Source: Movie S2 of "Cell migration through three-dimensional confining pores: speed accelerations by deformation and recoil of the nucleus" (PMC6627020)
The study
The authors film human HT1080 fibrosarcoma cells migrating through 3D collagen and microdevices, and ask how the shape and stiffness of the nucleus relate to migration. Cells carry the Fucci cell-cycle indicator (red in G1, green in S/G2/M).

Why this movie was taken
To follow nuclear shape and position in single cells in collagen with GM6001, an MMP inhibitor that blocks collagen degradation and so increases confinement. Only thresholded nuclei are shown (white on black), cropped from larger time-lapse recordings; cell bodies and collagen are not visible. Six G1 panels are left of the thick yellow line, six S/G2 panels right. The first part shows nuclei only; the second adds centroids (blue) and the tracks connecting them. Pink (G1) or green (S/G2) segments are steps the authors selected as 'phase IV events', using nuclear shape and speed together. The asterisk marks a cell shown in another figure. The printed clock runs from 0 to 116 min; frames were taken every 4 or 5 min. No scale bar is visible.

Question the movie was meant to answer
How do nuclear shape and nuclear movement change over time in G1 and S/G2 cells migrating in confinement?

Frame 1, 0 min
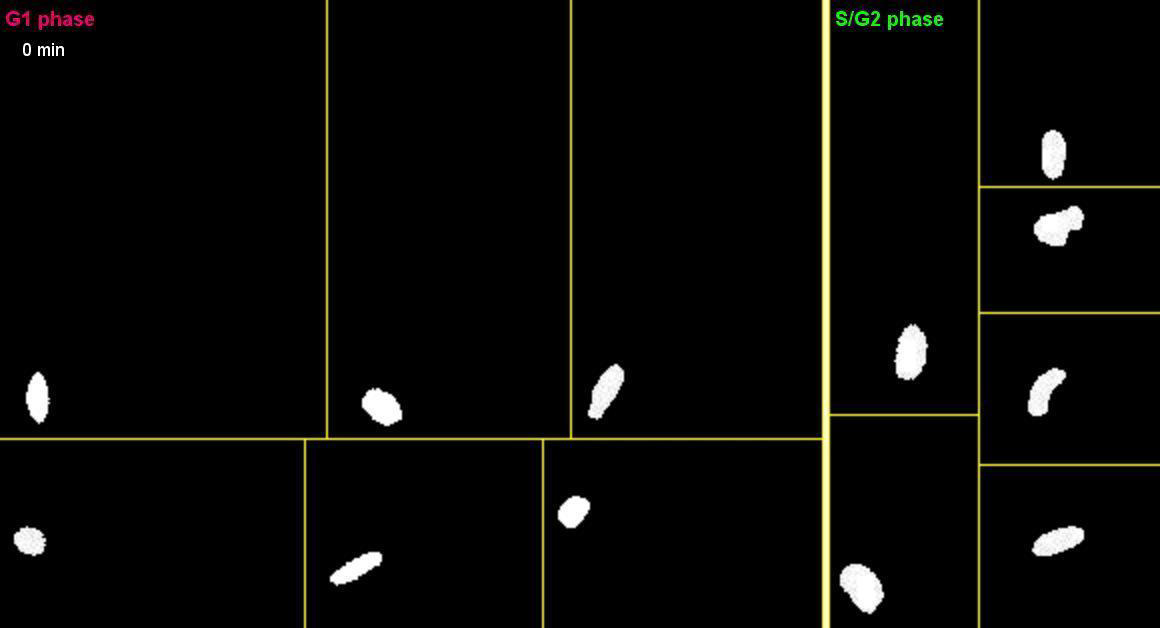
These HT1080 fibrosarcoma cells are moving through collagen they can no longer cut: GM6001 blocks their matrix metalloproteinases, so each cell must fit through the pores already there. The nucleus is usually the largest and stiffest part of the cell, and lamin A/C and chromatin resist its deformation. In other work on confined cells, actomyosin contraction pushes or pulls it through gaps, with force reaching the lamina through LINC complexes. Fucci sorts the cells into G1 and S/G2, so the movie asks whether a nucleus that is replicating or has replicated its DNA, and is typically larger, changes shape and advances differently from a G1 nucleus.

At the start the nuclei are already in varied shapes in both phases. Among the G1 cells, some nuclei are compact and nearly round, while others are drawn into spindles or narrow rods. In S/G2, two nuclei are broad ovals, one is bent like a bean, and one carries a side lobe, probably where it bulges into a gap or bends around a fibre, though the collagen is not shown. Several S/G2 nuclei look larger in outline than the round G1 ones, but the groups overlap. One time point cannot tell passing squeezes from stable shapes, or show which cells are moving.

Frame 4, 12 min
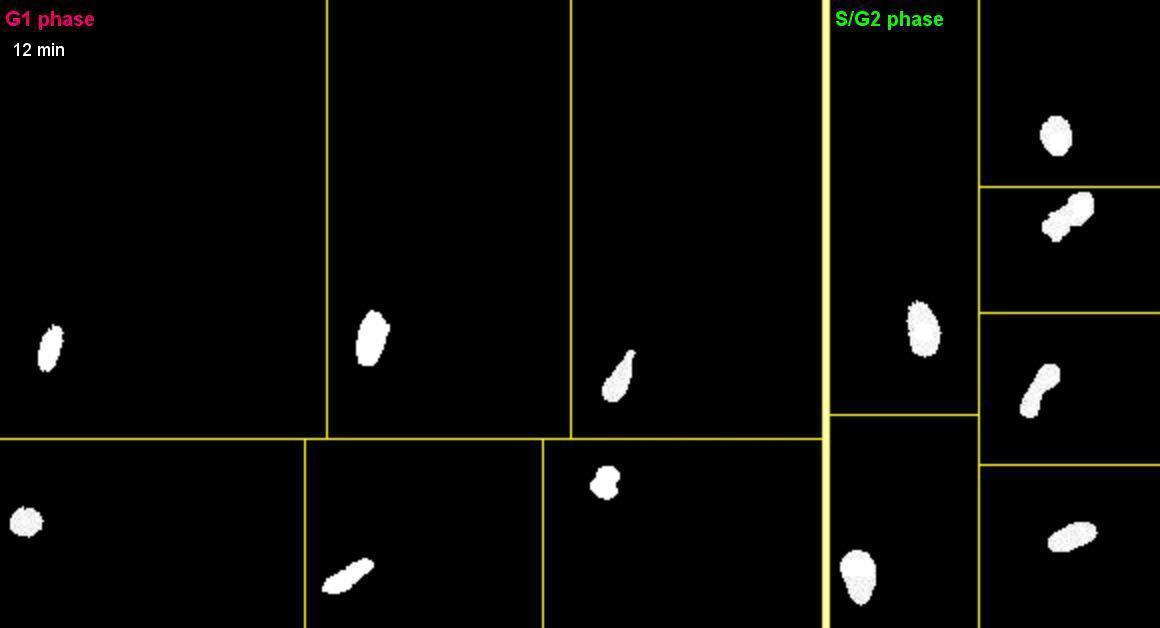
Nuclear shape and nuclear advance are only loosely coupled over these 12 minutes. The lobed S/G2 nucleus is passing through what is probably a narrow pore: its side lobe grows while the main body shrinks, with a waist between them by 8 min, yet its centre shifts little. This supports the earlier guess of a bulge into a gap; chromatin and nucleoplasm probably shift forward as the stiff lamina is squeezed at the waist. A G1 nucleus extends a thin tip at its upper end while its bulk hardly advances, either a probing squeeze or a local bulge of the envelope.

Other G1 nuclei move with less distortion. One turns, elongates along its path and speeds up, covering more than its own length, while a spindle-shaped nucleus travels about one length, keeping its form. A compact one moves too, then becomes notched. The remaining nuclei shift less. No S/G2 nucleus matches the fastest G1 nuclei yet, but these are few, selected cells.

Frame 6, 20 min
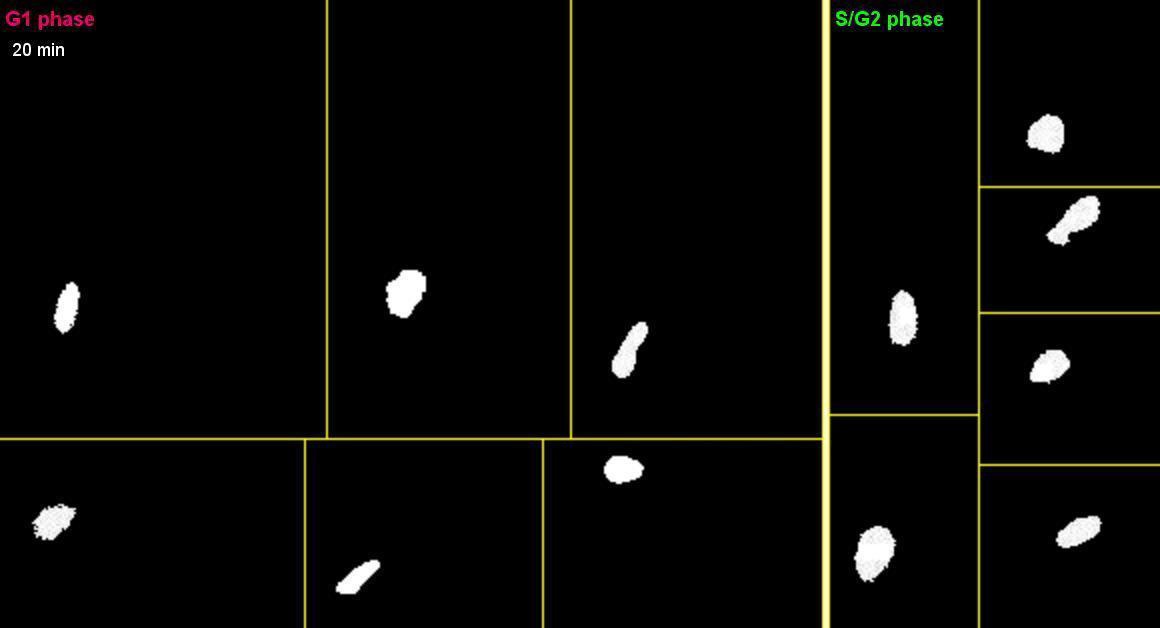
The nuclei show both ends of a squeeze here: one G1 nucleus enters while one S/G2 nucleus comes out. The thin tip on the G1 nucleus thickens into a front lobe as the rear body narrows and follows, which favours real entry into a gap over a local bulge. The S/G2 nucleus coming out is the one that began bent like a bean and had straightened into a waisted rod by 12 min: its front lobe fills while the rear shrinks to a tail by 16 min, and by 20 min it is a compact oval, about half a length further forward. Chromatin and nucleoplasm have probably passed the tight point, letting the lamina recoil. The lobed S/G2 nucleus is not through: most of its mass now lies in the former side lobe, but it still trails a small rear lobe, with little net advance.

Advance does not require a squeeze. The fastest G1 nucleus broadens and slows by about a third, probably in a wider space, though rotation could look similar in projection. The spindle-shaped G1 nucleus again travels nearly one length without reshaping. The round one stretches as it speeds up, and the notched one smooths into an oval, so its indentation was transient.

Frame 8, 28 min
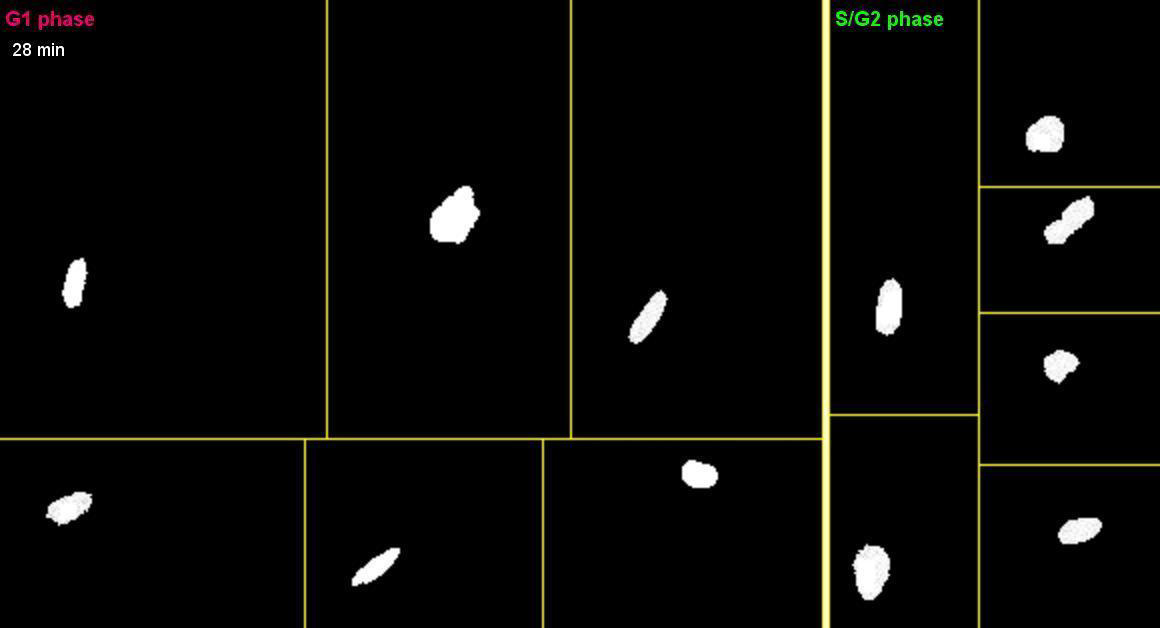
The G1 nucleus that was entering a gap now appears to be wholly inside it. Its rear body thins until the outline is one smooth rod, and its centre advances more than half a length. It has not rounded up again, so the lamina is probably still held by a long, tight passage. Other G1 nuclei travel further with less distortion. The large, broad one covers over one and a half of its lengths and by 28 min pushes a small nub forward, perhaps the start of another squeeze. The compact one goes relatively furthest, about two lengths: it rounds up during a single jump of more than a length between 20 and 24 min, then slows. The slender ones advance about half a length or less.

The S/G2 nuclei barely advance, yet some reshape. In the lobed one, the rear lobe fills while the front shrinks and its centre slips slightly backward, so my earlier "trailing" lobe may be a bulge in a new direction or a retreat. Another rounds, then bulges sideways. Deformation alone therefore does not mean progress.

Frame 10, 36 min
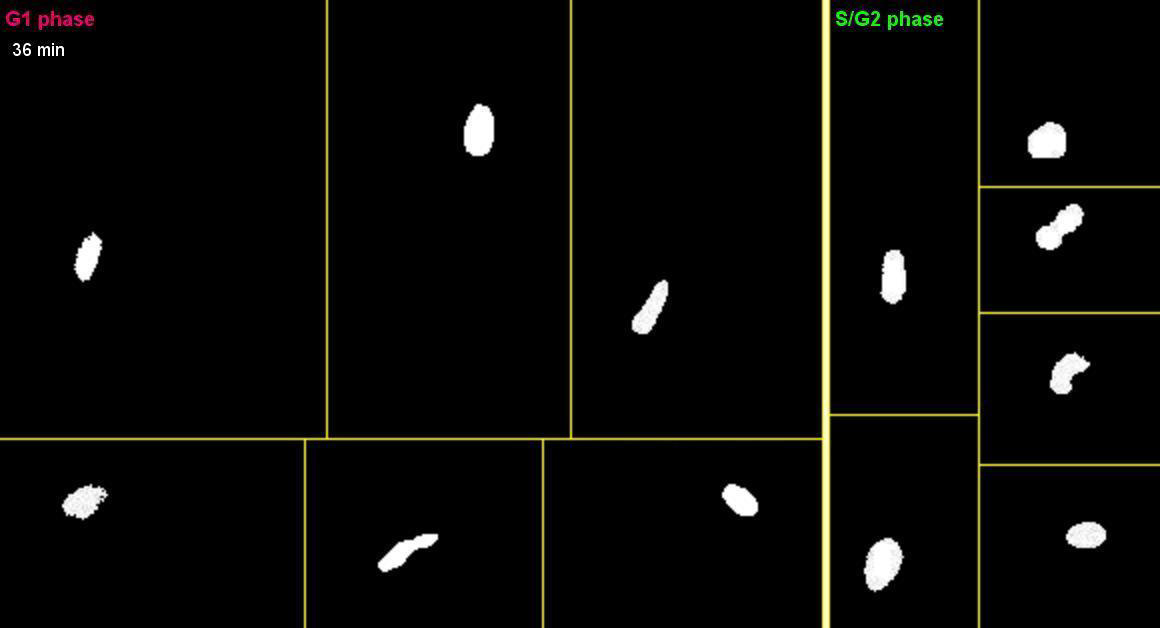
The large G1 nucleus completes a rapid squeeze, so the nub noted earlier was the start of passage. At 32 min most of its mass lies ahead of a thin neck, with only a small lobe behind; by 36 min it is a smooth oval that has travelled more than one and a half lengths. Most of the advance follows the neck, as if the rear was the last hold. Rear contraction probably helped push it through, though pulling from the front is possible.

The smallest, most compact G1 nucleus forms a blunt point, then jumps about a length as an oval. Another G1 nucleus sends a thin, bent tip forward and advances over half a length, probably entering a gap.

One S/G2 nucleus advances about half a length with little distortion. In the waisted one, the former rear lobe swells and the centre slips back further, which favours reversal over a trailing lobe. Another bends into a hook with little progress, perhaps around a fibre.

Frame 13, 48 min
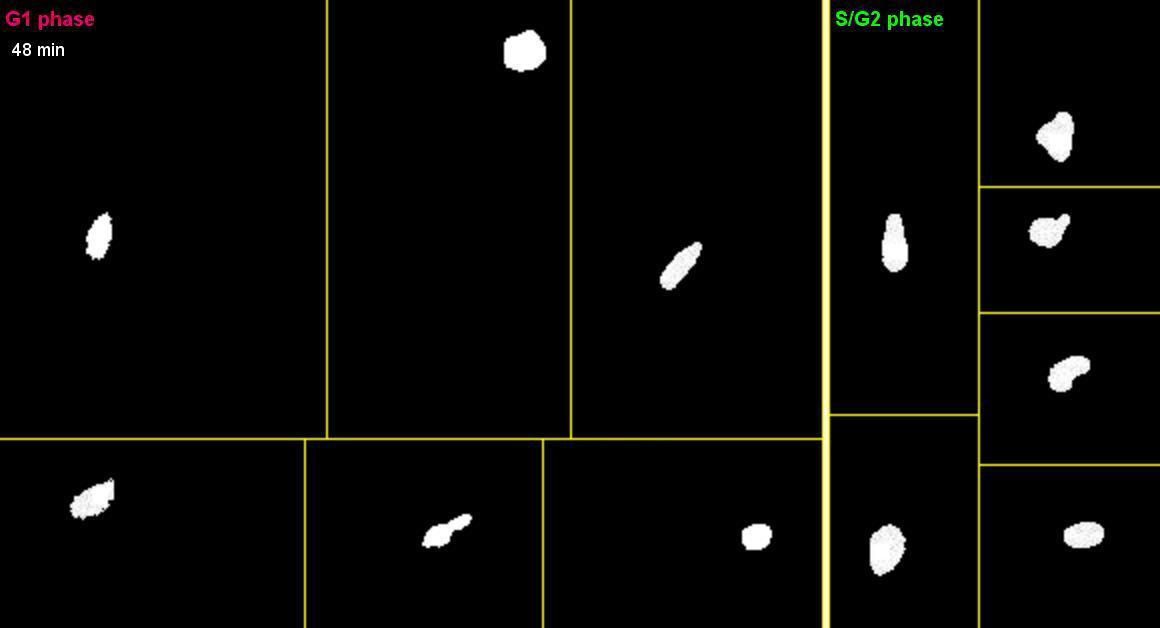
Repeated squeeze and recoil drives one G1 nucleus forward. The one that had sent a thin, bent tip ahead does pass through: by 40 min most of its mass lies in front with a small lobe behind, by 44 min it is a compact oval, and by 48 min a new tip and waist mark the next probable pore. The quick rounding suggests the lamina stores elastic energy and the deformation is largely reversible.

The large G1 nucleus coasts out of its squeeze, covering over one and a half lengths but slowing at each step as it becomes nearly round. Either pushing force is fading or the space is opening up. A rod-shaped neighbour advances almost a length while staying slender, so rounding is not required for progress.

In S/G2, the waisted nucleus nearly finishes its reversal: the old front shrinks to a stub as the rear swells, probably a failed passage. One elongated nucleus advances over half a length and tapers in front; another grows lobes with little progress.

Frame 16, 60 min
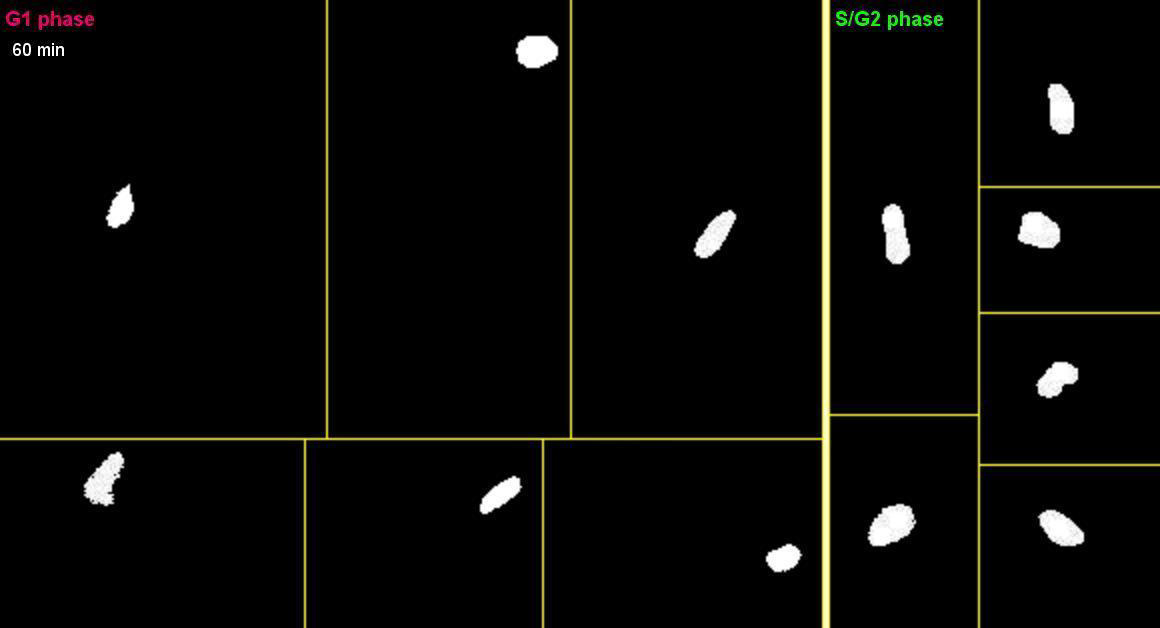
Nuclei recover from a squeeze whether or not it succeeds. The waisted S/G2 nucleus absorbs its stub by 56 min and becomes compact with little net movement, completing the reversal. Its lamina has probably relaxed out of the pore, perhaps helped by weakened forward force.

In G1, the nucleus at its second probable pore loses its waist by 52 min and advances over a length at nearly constant speed as a slender rod. Unlike its first passage, it does not round up, so the space ahead is probably still narrow. The large G1 nucleus stays roundish but almost stops; this may be spent contractile force or a new barrier. The smallest speeds up over about a length, while another sharpens its front and makes most of its advance after 56 min.

S/G2 nuclei can progress too: one smooths away its side lobe and advances over half a length, and two ovals turn and shift nearly half. The tapered one barely moves as a shallow waist forms, suggesting slow entry into a gap.

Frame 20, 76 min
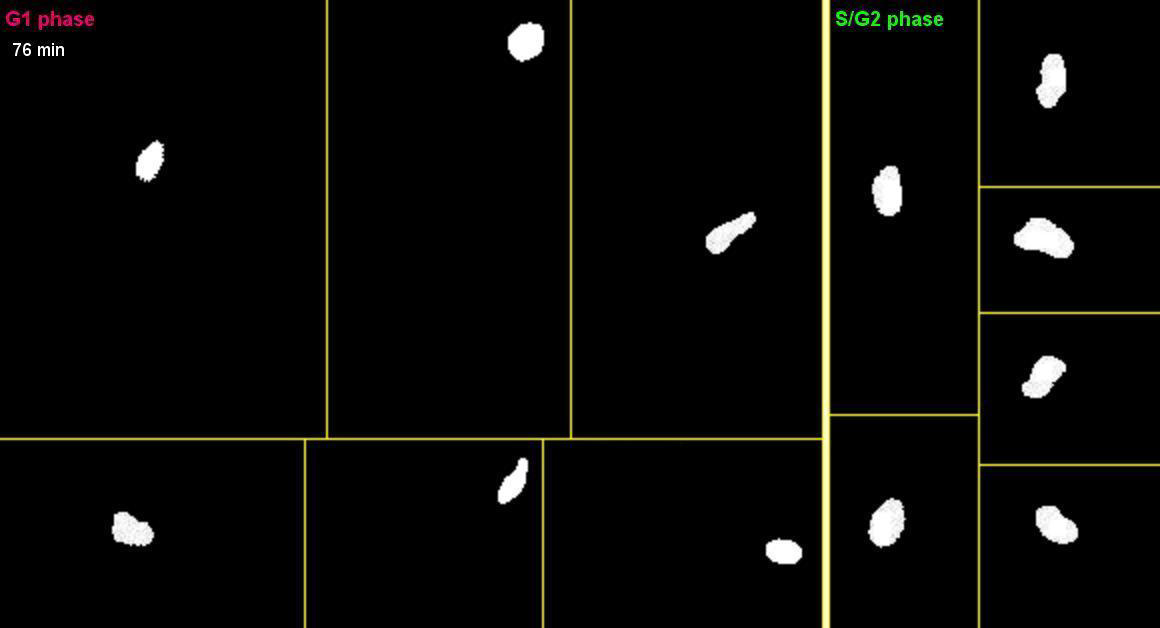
One G1 nucleus squeezes around a sharp corner in stages, and its rear again seems to be the last hold. By 64 min a small lobe has formed beyond a tight neck with little advance. By 68 min that lobe holds much of the nucleus, leaving a thin, angled tail, and by 72 min the tail is absorbed into a compact oval. Most of the movement falls between 64 and 72 min, probably as contraction and recoil carry the rear through.

Another G1 nucleus loses its pointed tip, waits, then advances about a length after 68 min. The slender one keeps a thin front tip but barely advances, as if stalled at a gap. A second thin-tipped nucleus advances a little to 64 min; its outline is then identical in every frame, so its track has probably ended there and says nothing about stalling. The smallest pauses at 64–68 min without distortion and then starts back the way it came.

The S/G2 nucleus with the shallow waist does pass: its front fills, its rear shrinks, and it rounds after about three-quarters of a length. A second advances half a length while becoming lobed; a third elongates sideways with little progress. S/G2 nuclei can therefore complete squeezes, although this one does so more gradually.

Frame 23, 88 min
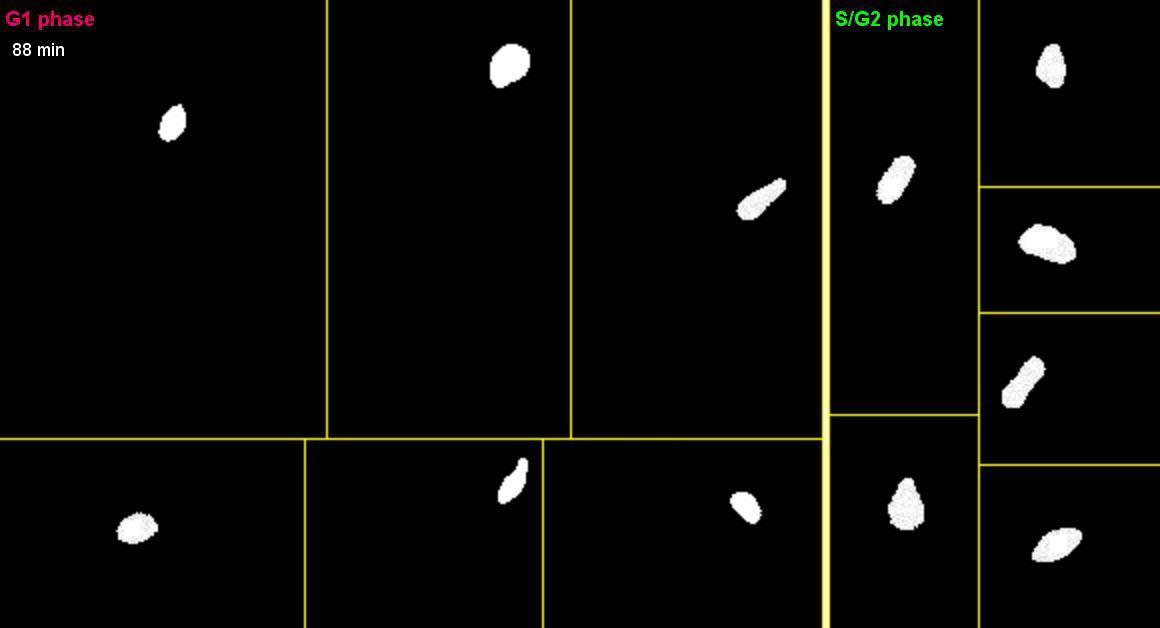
Several G1 nuclei now travel with little further deformation, though not all of them forward, while S/G2 nuclei mostly reshape. The smallest, a compact oval, covers over one and a half lengths by 88 min after a slow first step, but it is going back along the route it came by. Another advances about a length steadily. The large round one moves off again, probably also back the way it came, with a slight taper ahead. With proteolysis blocked, a pore the nucleus has already passed may be the easiest way out. The slender G1 nucleus that seemed stalled takes up its thin tip, travels about three-quarters of a length as a rod, then narrows in front again, probably at the next tight spot. The other thin-tipped nucleus is still unchanged in every frame, as expected of a track that has ended.

In S/G2, a two-lobed nucleus becomes a smooth rod and advances under half a length. Another pushes out a blunt tip and moves about half a length, probably entering a gap. One rounds up, then elongates across its former axis with modest displacement, either squeezed in a new direction or tilting in 3D.

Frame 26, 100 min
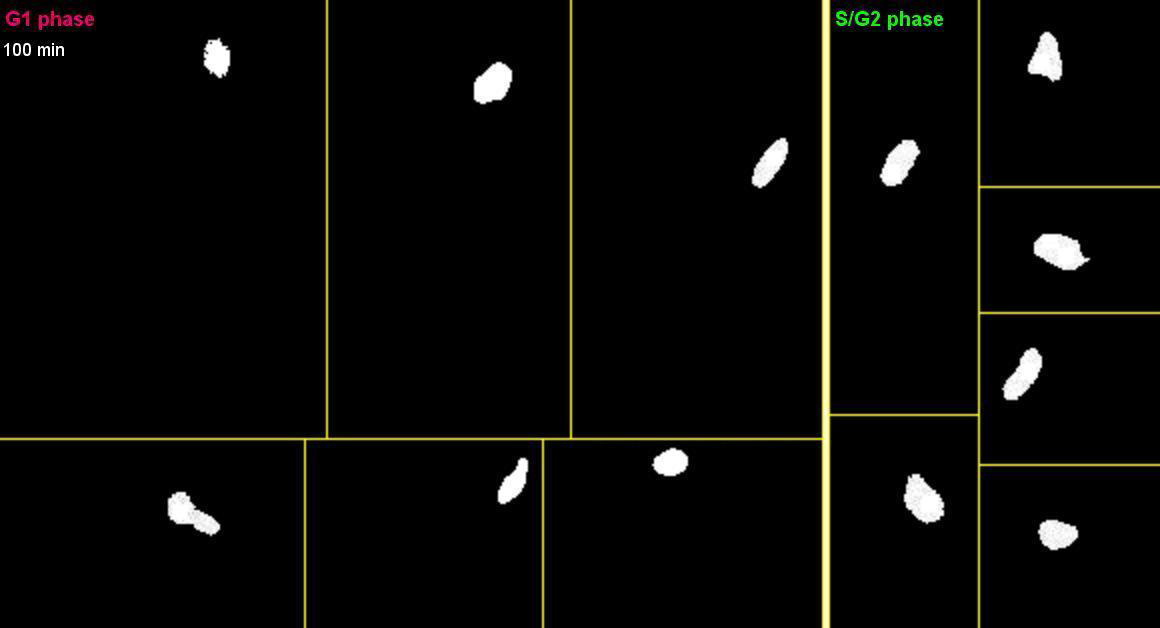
G1 nuclei are clearing tight spots within minutes, and again recoiling once the rear comes free. One has almost all its mass ahead of a thin neck and a small tail by 92 min, then is compact by 96 min. By 100 min it has sent a lobe out on a different side, probably into another pore, so a nucleus can turn soon after a squeeze. Another is a waisted rod at 92 min and a compact oval by 96 min, covering nearly two lengths before slowing. The slender one shows a waist, then speeds up as it smooths. The smallest covers over two lengths as an oval, needing no squeeze, but this carries it back along its own earlier route, which it has already shown it can pass.

The S/G2 nuclei move at most about a third of a length. The spindle rounds up almost in place, and the blunt-tipped one shifts sideways as its tip shortens, weakening my reading of gap entry. The large G1 nucleus keeps an identical outline from 92 min, so its track may have ended.

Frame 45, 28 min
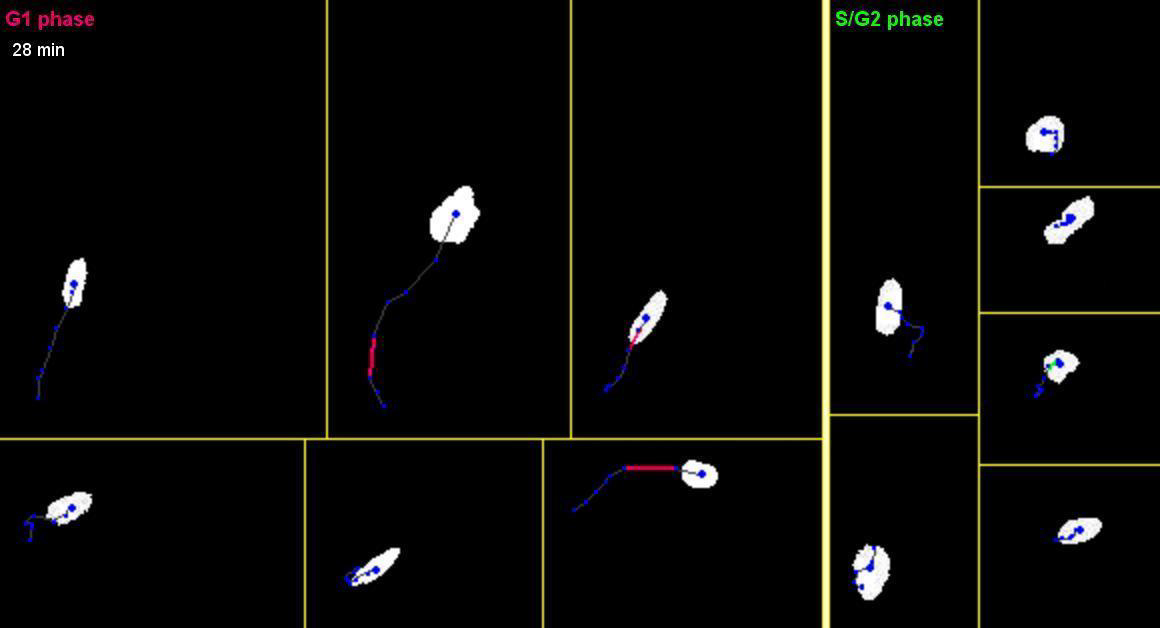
By 116 min one G1 nucleus has followed its new lobe into what is probably a second pore, moving over a length as a rod by 112 min, then becoming notched again. The G1 nucleus that had rounded by 96 min stays compact to 104 min, then stretches on a new heading and travels about one and a half lengths. In S/G2, one nucleus grows a side lobe and another draws out a narrow tip, each with half a length of advance or less. Three G1 outlines, including the smallest nucleus from 100 min, no longer change, so those tracks have probably ended.

The movie then restarts with centroid tracks, reaching 28 min. Most G1 paths are longer and straighter; S/G2 paths are short and often crooked, partly because mass shifting between lobes moves the centroid. Three G1 steps and one short S/G2 step are marked phase IV. The large G1 nucleus's longest steps are unmarked, while a short step in another is marked, so speed alone does not define it. Phase IV may capture release after squeezing: the smallest G1 nucleus and the S/G2 nucleus round up during their marked steps, but the other two G1 nuclei stay elongated.

